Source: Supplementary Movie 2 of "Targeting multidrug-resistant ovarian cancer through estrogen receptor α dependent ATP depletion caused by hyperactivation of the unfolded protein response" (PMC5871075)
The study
The authors work with cultured human ovarian and breast cancer cells and mouse xenografts. They test how BHPI, a small molecule that binds estrogen receptor α at a site different from estrogen's, acts on cell signalling and on drug-resistant cancer cells.

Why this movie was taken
To follow calcium in living PEO-4 cells, an estrogen receptor α-positive human ovarian cancer line, given 10 μM BHPI in medium without added calcium (0 mM CaCl2). The cells carry the calcium dye Fluo-4 AM. Signal is shown in false colour, from basal to highest calcium: purple, blue, green, yellow, red, white. Single panel; scale bar 20 μm. The paper says the compound was added at 50 s; no clock is visible in the frames supplied, and the frame interval is not stated.

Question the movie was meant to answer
Does cytosolic calcium change after the compound is added without extracellular calcium, and if so, when, in which cells and for how long?

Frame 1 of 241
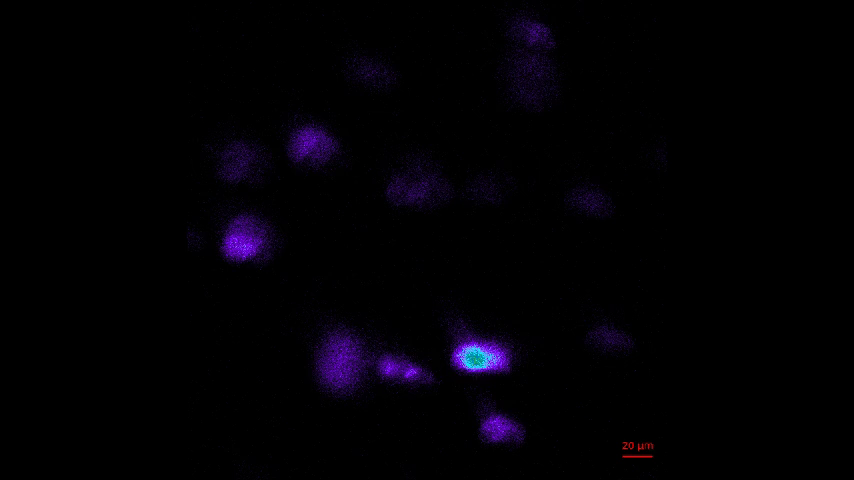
These PEO-4 ovarian cancer cells are mostly at rest, with their pumps holding cytosolic calcium low. Cells generally keep it near 100 nM by pumping calcium out across the plasma membrane (PMCA) and into the endoplasmic reticulum (SERCA), whose lumen holds it at hundreds of micromolar. When phospholipase C makes IP3, IP3 receptors open and this store empties into the cytosol; entry through plasma membrane channels normally prolongs the rise and refills the store.

The experiment asks whether BHPI, acting through estrogen receptor α, triggers that release. With no calcium added outside, a rise would point to internal stores, and it should fade as pumps clear the cytosol and little calcium enters to replace it.

About a dozen scattered cells show Fluo-4 signal at the basal end of the scale, consistent with a baseline before the compound, which frame 1 should precede. They differ in brightness, and one cell in the lower group stands well above the rest, reaching the middle of the scale at its centre. It may have raised calcium, from spontaneous activity or damage, or simply more dye or thickness, since Fluo-4 intensity alone cannot separate these. Each cell's later change must therefore be judged against its own start.

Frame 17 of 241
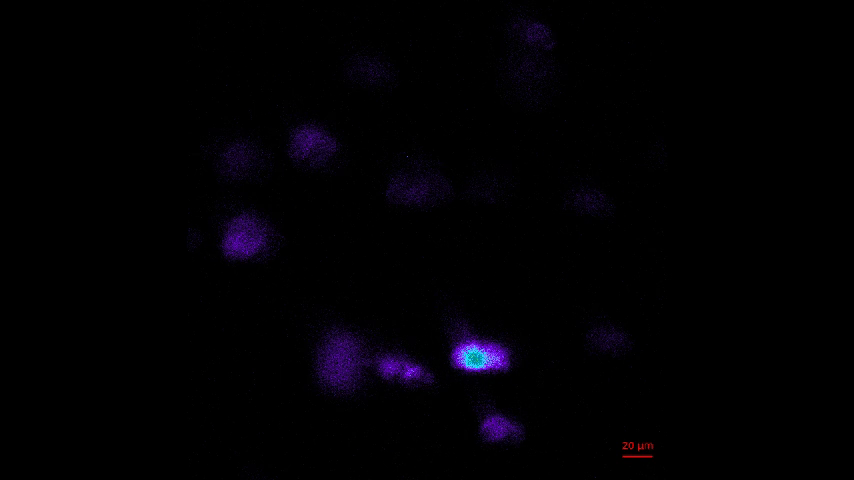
No cell has released its calcium stores yet: the PEO-4 cells stay at rest, and their Fluo-4 signal sinks slowly instead of rising. The decline is gradual and shared by cells that do not touch, with the left-hand cells and the faint upper pair all dimmer than at the start. A signalling event would more likely begin abruptly and at different times in different cells.

Bleaching alone does not fit well, because it should take a similar share from similarly lit cells. The large lower cell and the small bottom cell lose about a quarter of their displayed signal, while the small elongated cell between the large one and the brightest loses only a few per cent. A real fall in resting calcium could contribute, since with little calcium outside to leak in, PMCA would keep exporting it. Unequal dye export or a slow focus drift could also do this, and a single-wavelength dye cannot separate them. A later response must therefore be measured against a falling baseline.

The bright lower cell remains far above its neighbours and its core dims only slightly. That makes a brief spontaneous spike less likely, leaving heavy dye loading, thickness or sustained high calcium.

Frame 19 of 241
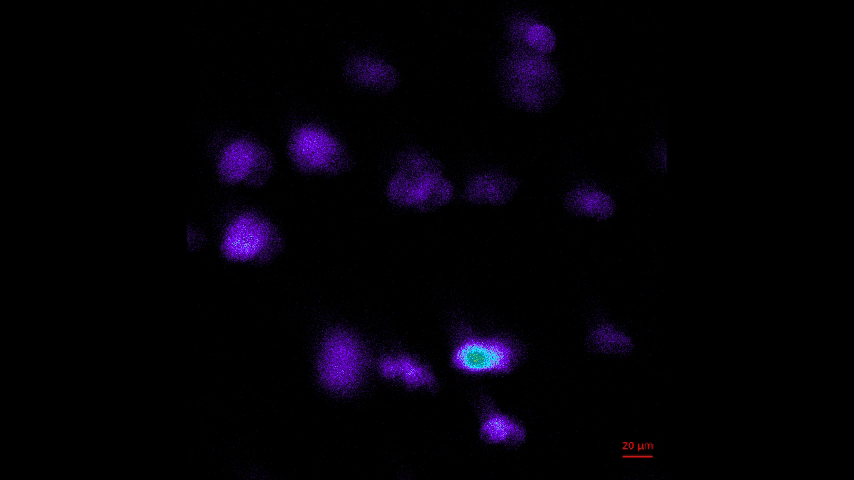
Cytosolic calcium probably begins to rise across the whole population: after the slow decline, every PEO-4 cell's Fluo-4 signal steps up together between two successive images. The cells do not touch, so this synchrony argues against spontaneous spikes or a wave passing from cell to cell, and suits something reaching them all through the bath, probably the compound. In that case, with no calcium added outside, IP3 receptors emptying the endoplasmic reticulum would be the likely source. The spaces between cells stay dark, so the compound does not light up the medium itself.

The addition also seems to disturb the dish. Most cells shift about 1 μm the same way, the small elongated cell changes from two bright spots to one continuous body, and the central cell's upper lobe becomes clearer, all of which suit a change of focus. The step therefore cannot yet be read as pure calcium release. Relative to their start, the dimmest cells gain most, several of them roughly four- to sevenfold on the display scale; the leftmost cells gain most in absolute terms, and the brightest cell's core rises only slightly. Continued climbing at cell-specific rates would favour release; a flat plateau would favour refocusing.

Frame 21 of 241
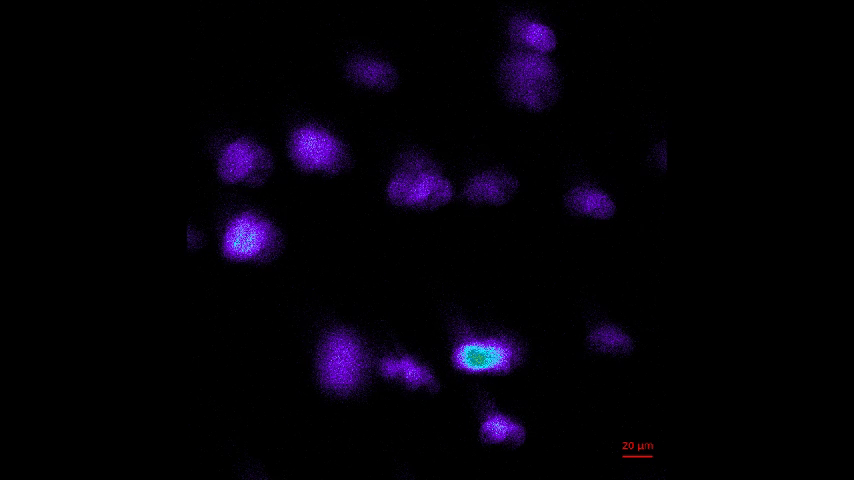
Most PEO-4 cells keep gaining cytosolic calcium after the step, so the response looks less like a single jump in focus. Among the three left-hand cells, which should have met the compound almost together, the lowest gains most in Fluo-4 signal, its upper-right neighbour nearly as much in proportion, and the third clearly less. The upper pair, the central cell and the faint cells to its right each climb by about two fifths, and the large lower cell by less.

Three cells behave differently: the small bottom cell and the small elongated cell barely move beyond the step, and the initially brightest cell's core does not climb further although the cell as a whole brightens a little. Such unequal gains lean toward release, because cells differ in receptor and phospholipase C activity and in how full their stores are. In other cells, a slow calcium rise often precedes the point where calcium itself helps open more IP3 receptors and release becomes explosive; nothing explosive is visible here. Cell positions have now settled, but some refocusing could still account for part of these gains.

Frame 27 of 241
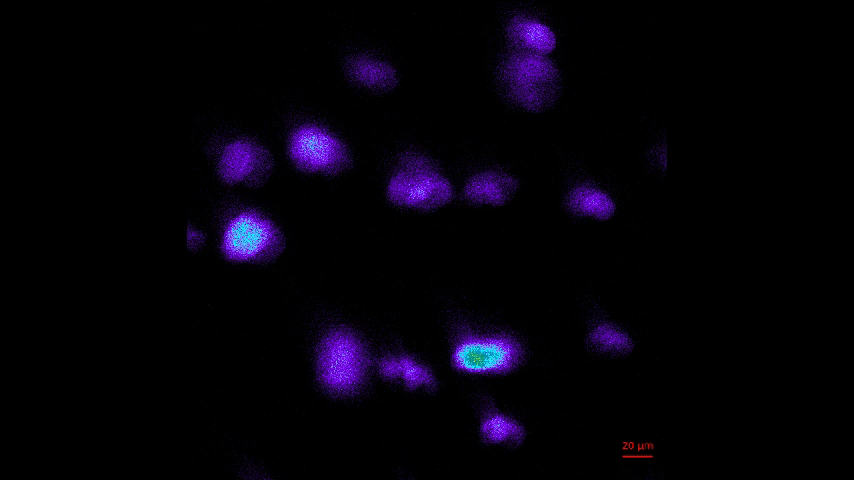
A sustained calcium rise now involves much of the population, and one PEO-4 cell leads it. The lowest of the three left-hand cells gains Fluo-4 signal at every new image and its core moves well above basal. Its neighbour at upper right climbs more slowly, while the third cell slips back slightly. Refocusing should not lift one cell progressively while its neighbour dims, so this strengthens the case for release, and with no calcium added outside, internal stores are the likely source.

The large lower cell, the upper pair, the central cell and the faint cells to its right also keep rising, and the initially brightest cell gains again as its high-signal core broadens. Only the small bottom cell slips with the third, and the small elongated cell holds level.

The rise is slow and fills the leading cell's core rather than sweeping in from one edge. Probably IP3 is building gradually, and release slightly outpaces SERCA and PMCA without yet triggering the explosive, calcium-driven opening of IP3 receptors. The cells that do not climb may make less IP3 or clear calcium faster.

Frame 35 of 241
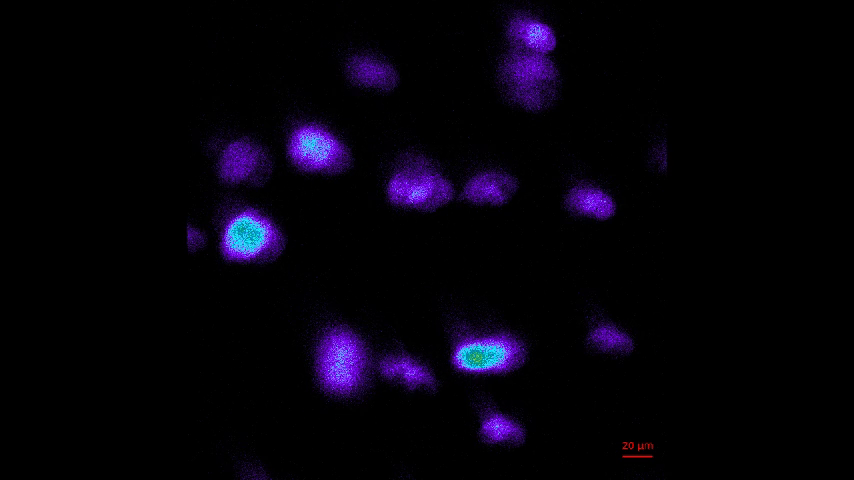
The leading cell, the lowest of the three on the left, keeps raising its cytosolic calcium. Its Fluo-4 core brightens progressively and now reaches the middle of the scale, approaching the cell that was brightest from the start. The climb is smooth, with no spike, dip or travelling front, so release still seems to outpace removal only slightly. Weak IP3 receptor opening would fit, but so would slowed SERCA pumping, which leaves the normal leak from the endoplasmic reticulum unopposed; in HEK-293 cells, a SERCA blocker raises cytosolic calcium through this leak even without calcium outside [PMC10083721]. The movie cannot separate these. Trace calcium in the medium could also contribute a little entry.

Most of the population rises with it, at lower rates. The upper-right neighbour and the large lower cell each gain about a quarter, and the upper pair, the central cell and the faint right-hand cells gain less. The initially brightest cell also still gains a little. The exceptions are the third left-hand cell and the small elongated cell, which slip back, and the small bottom cell, which hardly moves. The cells therefore share an onset but not a rate.

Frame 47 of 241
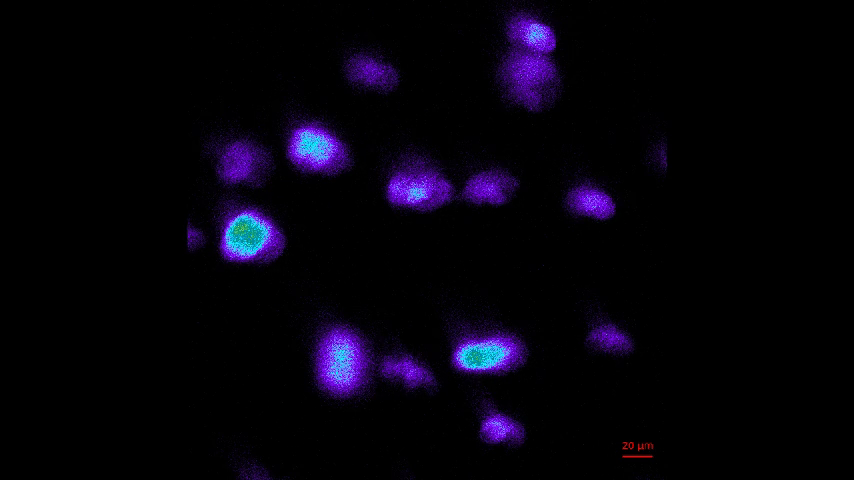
Calcium keeps building up in most PEO-4 cells. The leading cell on the left keeps climbing, and its Fluo-4 core passes that of the cell that was brightest from the start. The large lower cell rises steadily along its centre, gaining more than a quarter, and the upper-right neighbour and upper pair gain too. The central cell's bright spot strengthens clearly, and even the faint cells and the third left-hand cell creep upward.

Two cells turn the other way. The initially brightest cell, which had been gaining since the step, passes its peak and its core dims, and the small elongated cell near it loses signal as well. A change in focus or illumination shared by the field cannot lift some cells while these fall. They may be clearing a short calcium rise or losing dye; the signal alone does not say which.

With no calcium added outside, the rising cells are probably losing stored calcium slightly faster than their pumps recapture or export it. Their separate, smooth ramps suggest that each cell's own release and clearance set its pace, rather than a wave between cells.

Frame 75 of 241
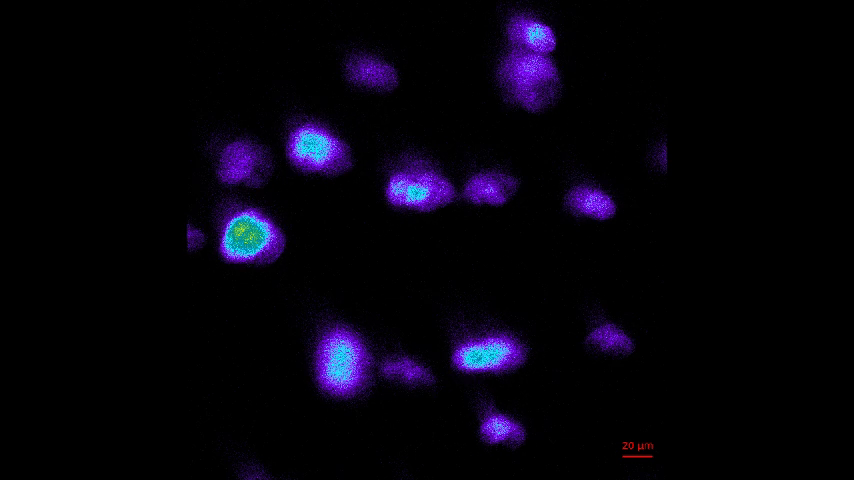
The responding PEO-4 cells are still accumulating cytosolic calcium, but the leading cell on the left is nearing a balance between release and removal. Its Fluo-4 core moves further into the middle of the scale early in the interval, then gains more slowly. A draining store or pumps working faster as calcium rises could each slow the climb.

The large lower cell keeps brightening along its centre, the leading cell's upper-right neighbour gains a little, and the central cell shows the largest relative gain: its bright patch enlarges and the region beside it brightens. That patch could mark the nucleus, where Fluo-4 is often brighter, or thicker cytoplasm, so it need not be a local release site. The lower cell of the upper pair and the small bottom cell also climb.

The initially brightest cell and the small elongated cell next to the large one keep fading, while no other cell recovers. Any store release is therefore slow or removal is weak. Continued conversion of Fluo-4 AM to active dye could add to the slow rises, but it cannot easily explain why they began with the abrupt step after a falling baseline.

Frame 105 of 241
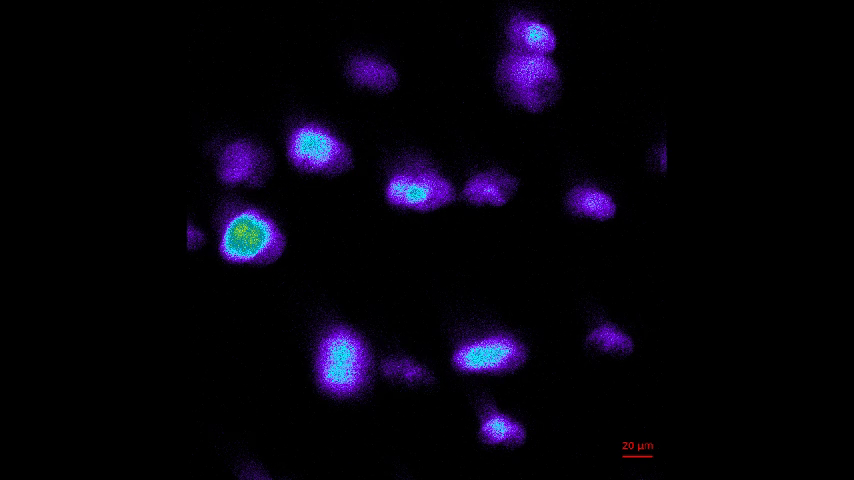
The responding PEO-4 cells have mostly moved from climbing to holding, so calcium reaching the cytosol now roughly matches what is removed. The leading cell on the left keeps its mid-scale Fluo-4 core almost unchanged, and its upper-right neighbour, the central cell and the large lower cell stay nearly level. The clearest late gain is in the small bottom cell, whose core rises out of the low range; the lower cell of the upper pair also continues upward slowly.

A plateau without added calcium is informative: PMCA should steadily drain the cell and end a simple release. Studies of other oestrogen receptor α-positive cells describe such a cycle for BHPI, with SERCA recapturing calcium while IP3 receptors stay open and let it back out, at a cost in ATP [PMC6013567]. That would fit here, but weak export would too. Trace entry, or Fluo-4 AM conversion running its course, could also flatten the curve.

The initially brightest cell and the small elongated cell beside the large one fade further, which may be dye loss or falling calcium.

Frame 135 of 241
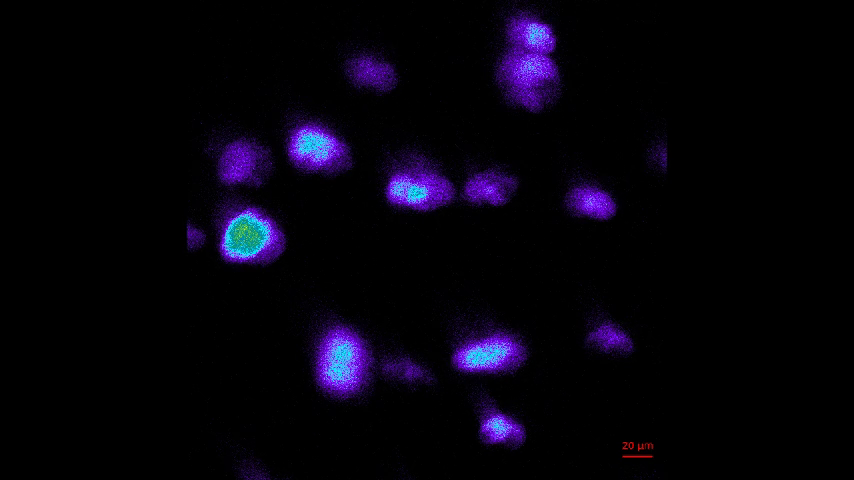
The PEO-4 cells are holding their raised calcium, and the long climb is over in nearly all of them. The large lower cell has levelled off, the small bottom cell stops its late rise, and only the lower cell of the upper pair still creeps up. No cell spikes, and no new responder appears.

Most cells lose a few per cent of their Fluo-4 signal in the first part of this interval, the leading cell among them. Because bright and faint cells dip together, a small focus or illumination change could explain that without any fall in calcium. The leading cell's upper-right neighbour loses slightly more, nearly a tenth, and may be starting a slow decline. The initially brightest cell and the small elongated cell fall faster than the rest.

If calcium is truly steady, release and reuptake are probably still cycling at similar rates, with little net export. Full recovery, expected once PMCA empties cells that cannot refill, has not begun in the main responders. An end to the climb also suits Fluo-4 AM conversion running out, so the plateau alone does not prove continued store release.

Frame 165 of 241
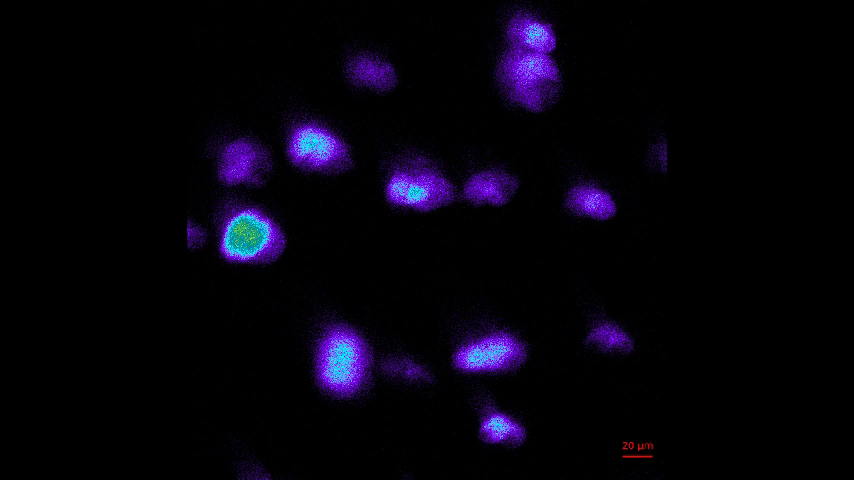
Most PEO-4 cells stay on their calcium plateau. The leading cell on the left keeps its mid-scale Fluo-4 core, the large lower cell holds, and the small bottom cell and the lower cell of the upper pair edge up slightly. The leading cell's upper-right neighbour and the central cell each lose about 4%, and the initially brightest cell about twice that, with its core fading clearly. Dye loss or focus remains enough to explain the smaller losses.

The persistence itself is useful. A short burst of IP3 followed by normal clearance should by now leave a falling signal, because PMCA would export calcium that the medium can hardly replace; in other cells, calcium signals run down within minutes in calcium-free solution [PMC10083721]. Holding level therefore favours either a lasting change in the balance, with release continuing or pumping and export weakened, or a signal set partly by dye that finished converting inside the cells. A vehicle-treated control, or emptying the stores beforehand with a SERCA blocker, would help separate these; this movie alone cannot.

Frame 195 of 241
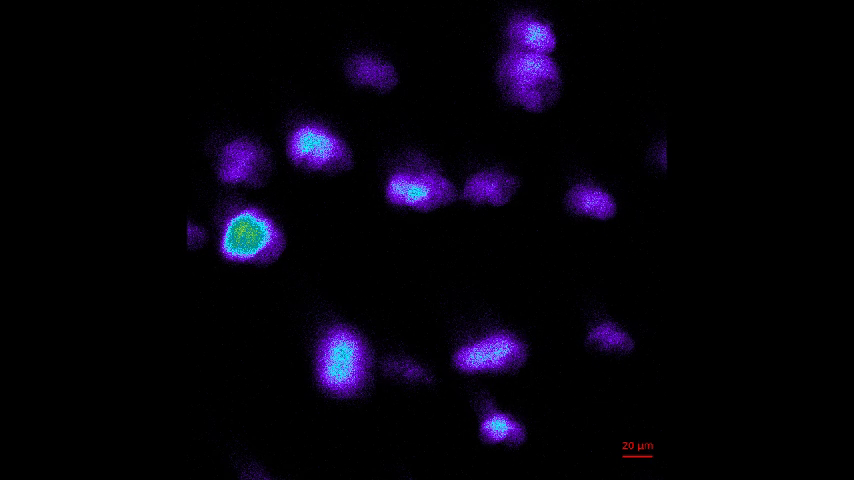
Most responding PEO-4 cells still hold their raised calcium, with no oscillation or new recruitment. The leading left-hand cell keeps its mid-scale Fluo-4 core, the large lower cell stays level and the small bottom cell is still edging up, while the initially brightest cell keeps losing its core and the small elongated cell sinks further. The faint cells hold or drift down by a few per cent, yet remain several times brighter than just before the step, so they too have a lasting response despite sitting low on the scale.

This difference suggests that the steady cells may be offsetting some dye loss with a small continued calcium supply, although dye export and bleaching can also differ between cells. If stored calcium sustains the plateau, release and SERCA reuptake are probably cycling with little net loss through PMCA. The absence of repeated spikes argues against the regenerative IP3 receptor cycles seen in many stimulated cells, but fits a weak, steady leak or slowed pumping. The longer the signal holds without added calcium, the less a brief release followed by normal clearance can explain it.

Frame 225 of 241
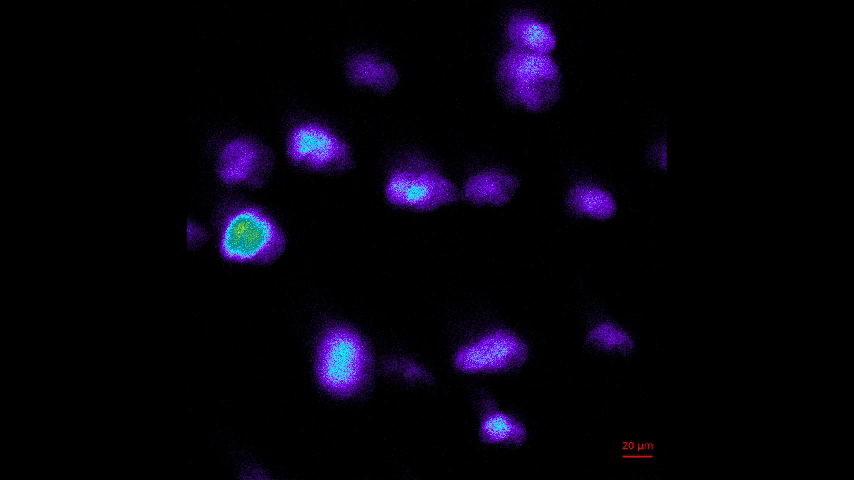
The PEO-4 cells still hold their separate calcium levels, with no spike or new responder. The leading left-hand cell keeps its mid-scale Fluo-4 core, and the large lower cell, central cell and small bottom cell stay level, as do the faint cells, still above their level before the step. The initially brightest cell and the small elongated cell continue to dim, by less than a tenth each.

The steady cells also keep their outlines and their dye, so their plasma membranes are probably intact; a ruptured cell would lose Fluo-4 quickly. This makes gross injury a less likely cause of the sustained signal, though it does not exclude milder stress, and the two fading cells cannot be judged this way.

If stores feed the plateau, their calcium is probably still cycling through release and SERCA reuptake, with little lost outward. The uneven response may reflect differences in receptor, phospholipase C or pump activity between cells, but unequal dye loading remains possible.

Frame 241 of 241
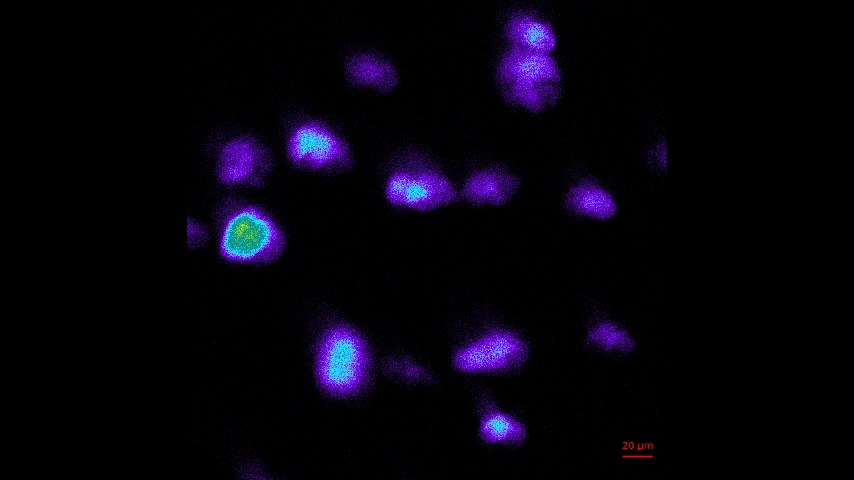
The PEO-4 cells end the recording with their calcium signal still raised, with no spike or new responder. In the last few images nearly every cell, bright or faint, gains about 3%. A change shared this evenly is probably focus or illumination rather than a new calcium release. The leading left-hand cell keeps its mid-scale Fluo-4 core, while the initially brightest cell and the small elongated cell stay at their reduced levels.

Over the whole movie, a shared step was followed by slow, unequal rises in most cells, which levelled off and lasted, with small losses in some, to the end. With no calcium added outside, stores are the likely source if these rises are calcium. Lasting release with reuptake, and little export by PMCA, would fit better than a brief IP3 burst. Slowed SERCA alone fits less well unless export is also weak, because cells with blocked SERCA normally clear the released calcium across the plasma membrane [PMC10083721]. Refocusing could explain part of the step and dye conversion part of the ramps, so BHPI's role needs a vehicle control.

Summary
PEO-4 cells keep cytosolic calcium low by pumping it out through PMCA and into the endoplasmic reticulum through SERCA. Opening IP3 receptors releases that store. Fluo-4 signal drifted down until frame 17, then stepped up in all cells by frame 19, probably when the compound was added. Most cells also shifted about 1 μm then, so a focus change may contribute. If that step marks 50 s, frames are roughly 3 s apart, and since each image is stored twice, new images come about every 5–6 s.

From frames 19 to 75, most cells kept rising smoothly at their own pace. The lowest left-hand cell became by far the brightest; its upper-right neighbour, the large lower cell, the central cell and the upper pair followed, and faint cells climbed too. The small bottom cell hardly moved after the step until about frame 40, then rose until about frame 105. Most cells held these levels to frame 241 without spikes; the upper-right neighbour and central cell lost about an eighth to a fifth from their peaks.

Two lower cells differed. The initially brightest cell peaked near frame 37 and the small elongated cell near frame 27, and both then faded below their starting signal.

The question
The movie answers partly. Fluo-4 signal rises without added calcium: a shared step at frames 17–19, then slow, unequal gains in most cells, largely complete by frame 75 and lasting to frame 241. The third left-hand cell made most of its gain in the step. Even the faint cells end several times brighter than just before the step.

Internal stores are the likely source if this is calcium, but the movie shows neither the source nor the mechanism. Focus change and trace outside calcium remain possible. Continuing dye conversion could add to the ramps but does not explain their abrupt onset after a falling baseline.

The sister movie, probably the one with estrogen, looks different: only some cells brighten strongly, at different times, and most fall back within tens of frames. Published work on other cells describes this contrast, a brief release with estrogen and a sustained one with BHPI [PMC6013567], so the match to BHPI is plausible. Without a visible clock, vehicle control or certain treatment identity, the rise still cannot be firmly assigned to it.

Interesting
Neighbouring cells respond differently: of the three left-hand cells, one rises strongly, one moderately and one little beyond the step. They may differ in receptor level, phospholipase C activity or store content. I am confident of the difference, not its cause. Ratiometric imaging, then staining the same cells for estrogen receptor α, would test it.

The rise lasts without added calcium or oscillations, although in other cells calcium signals run down within minutes in calcium-free solution [PMC10083721]. Open IP3 receptors with continued SERCA reuptake, the ATP-consuming cycle proposed for BHPI [PMC6013567], or weak export could sustain it; confidence is moderate because the dye is not ratiometric. EGTA outside, a SERCA blocker beforehand and an endoplasmic reticulum calcium sensor would help separate them.

Two cells rise and then fade below their start while neighbours hold. Falling calcium, dye export or a change in shape or focus could each do this; falling below the start favours dye loss, with low confidence. Drug-resistant cells can pump out the related ester Fluo-3 AM through P-glycoprotein [PMC10970462], but whether that matters here is unknown. A calcium-insensitive co-loaded dye and three-dimensional imaging would help distinguish these.

